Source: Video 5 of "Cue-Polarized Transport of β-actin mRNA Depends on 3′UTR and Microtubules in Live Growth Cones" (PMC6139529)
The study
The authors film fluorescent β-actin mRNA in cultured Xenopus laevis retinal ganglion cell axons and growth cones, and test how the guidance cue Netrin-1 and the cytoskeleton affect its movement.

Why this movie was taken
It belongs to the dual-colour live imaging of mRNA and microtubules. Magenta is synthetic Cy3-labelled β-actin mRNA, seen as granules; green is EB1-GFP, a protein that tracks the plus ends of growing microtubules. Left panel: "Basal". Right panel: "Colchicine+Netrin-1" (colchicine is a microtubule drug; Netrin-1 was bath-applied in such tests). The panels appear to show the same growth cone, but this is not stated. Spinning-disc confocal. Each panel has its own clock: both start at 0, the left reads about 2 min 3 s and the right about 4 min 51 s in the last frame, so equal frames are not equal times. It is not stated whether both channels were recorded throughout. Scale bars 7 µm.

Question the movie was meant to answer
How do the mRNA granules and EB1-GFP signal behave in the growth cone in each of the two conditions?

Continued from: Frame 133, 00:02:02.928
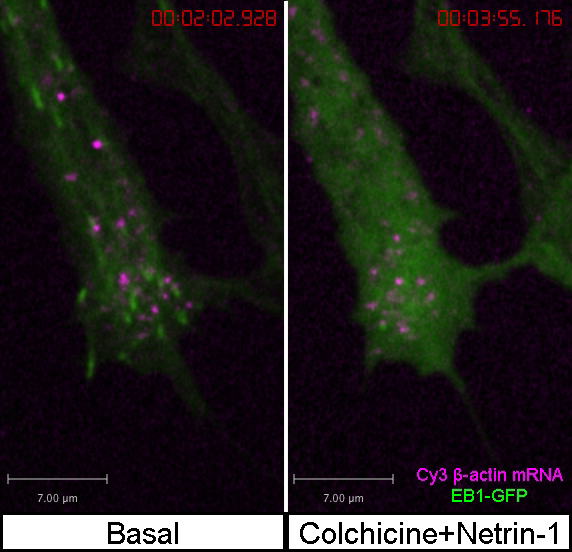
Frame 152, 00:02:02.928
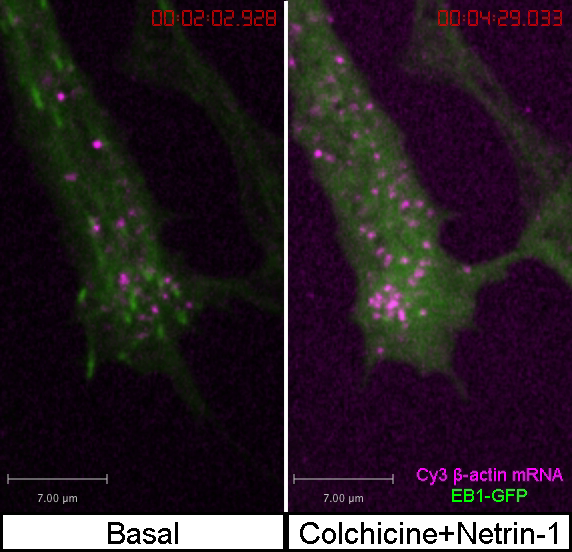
Under colchicine plus Netrin-1, the central β-actin mRNA accumulation turns out to have survived: its loosening was temporary. Granules gather again by about 4:06, are compact by 4:18, then open into separate granules by 4:29. Cy3 background more than doubles within about 4 s after 4:06, outside the axon as well as inside, so a recording or display change probably accounts for much of the reappearance of granules along the shaft. Their larger number is not evidence of new delivery.

Two movements do look real. A granule at the side-process base moves outward about 2 µm between 4:18 and 4:29 (roughly 0.2 µm/s), into the neck of the process, with no visible EB1 comet leading it. Surviving stable microtubules, actin-based transport or diffusion could carry it, so confinement is leaky here too. A granule seen at the filopodial base of the front corner drifts back by about 1 µm between 4:17 and 4:29, slow enough for actin flow. By contrast, a bright shaft granule stays almost fixed for 16 s.

EB1 remains mostly diffuse, without clear advancing comets. The long distal filopodium is lost from view by 4:05, through retraction or defocus, so the protrusion was not clearly sustained.

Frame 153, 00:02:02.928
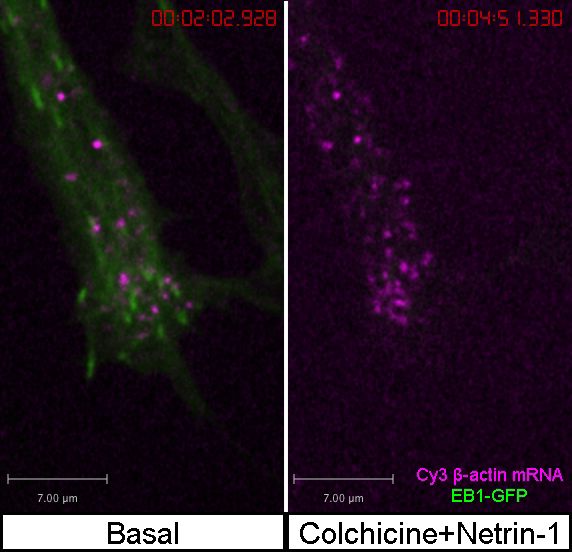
Under colchicine plus Netrin-1, the β-actin mRNA accumulation is still in the central domain 22 s later, as a loose, branched group of granules with its densest part within about 0.5 µm of where it was. Retention there therefore outlasts the constant rearrangement of individual granules. Shaft granules appear in a new pattern, but their paths cannot be matched across this gap. The granules at the side-process neck and front corner are no longer visible; they may have moved inward, but overall dimming could hide them.

EB1-GFP is almost absent from the growth cone and the neighbouring process while granules remain resolved, so this is probably a change in GFP acquisition or display, not EB1 loss or microtubule collapse, and microtubule state cannot be judged here.

Overall, basal microtubules repeatedly grew to the edge with granules moving partly independently, whereas colchicine plus Netrin-1 gave few advancing comets and mobile but mostly central mRNA. Without Netrin-1 or colchicine alone, their effects cannot be separated.

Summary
Microtubules supply the tracks of this retinal ganglion cell growth cone, and EB1-GFP marks their growing ends. In the basal recording (0:00–2:03), EB1 comets advanced down the shaft at about 0.2–0.3 µm/s, reached the leading edge repeatedly, then stalled, bent or faded. One pushed into a filopodium base by 2:03. β-actin mRNA granules moved both ways, paused, or stayed put as comets passed. One ran at nearly 1 µm/s (0:11–0:21), probably motor-driven on an existing microtubule. Others gathered at the side-process base, then slipped back (1:31–1:49).

Under colchicine plus Netrin-1 (0:00–4:51), advancing comets were rare but not absent. Most EB1 was diffuse or in nearly stationary central patches, yet single comets grew at 0.2–0.35 µm/s near 0:30–0:40, 0:57–1:02 and 2:05–2:10, then stalled; the last two reached the edge. Granules kept making short movements, but most stayed in a changing central cluster, with a few reaching the lamella, front corner or process neck. One flank spread until about 2:17 and withdrew by 2:38. EB1-GFP was nearly absent at 4:51, probably an acquisition or display change.

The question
The movie answers this partly. Basal EB1 forms advancing, edge-reaching comets while granules move partly independently: the same tracking finds about 35 advances over 1 µm per minute in the basal panel, about 8 in the first 57 s under colchicine plus Netrin-1, and no excess over chance links afterwards, although it missed two later comets visible by eye. mRNA there stays mobile but largely central. The apparent loss of comets over time is uncertain, because focus shifts at 0:57 and a display change at 2:03 weakens bright signal in both panels. The 4:51 frame supports persistent central mRNA but says nothing about microtubules. In these neurons colchicine is known to remove dynamic growth-cone microtubules while sparing shaft ones, and to block Netrin-1-induced protein synthesis [PMC4350973]; translation is not reported here. With no Netrin-1-only or colchicine-only panel, the drug's effect cannot be separated from the cue's, and whether Netrin-1 increased mRNA supply is unanswered. Apparently only one growth cone is shown.

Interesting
1. Individual granules rearrange, yet the central accumulation persists to 4:51. Anchoring, crowding or too few outward tracks could retain them; in hippocampal axons β-actin mRNA docks at actin-rich patches [PMC9804286]. Persistence is fairly certain, the cause is not. Single-particle tracking and photoactivated mRNA, with stable microtubules or actin labelled, would distinguish exchange from trapping.

2. One EB1 comet under colchicine plus Netrin-1 grew to the front corner at basal speed, with faint mRNA behind it, then remained at or near that corner for more than 30 s (2:10–2:46), longer than EB1 usually stays on a stopped end. The drug may leave a few ends growing normally rather than slowing all of them, and the lasting patch may mark very slow assembly or another binding site. The run is clear, the explanation is not; photobleaching recovery alongside labelled tubulin could test it.

3. The flank's withdrawal (2:17–2:38) followed a fresh protrusion, and a thick front filopodium separated into a short branch and a thin strand. An ordinary protrusion–retraction cycle is the simplest reading; GEF-H1 release and Rho contraction after microtubule loss remain possible, with low confidence. A RhoA sensor, ROCK inhibition and colchicine-only or Netrin-1-only growth cones, imaged in three dimensions, would help.

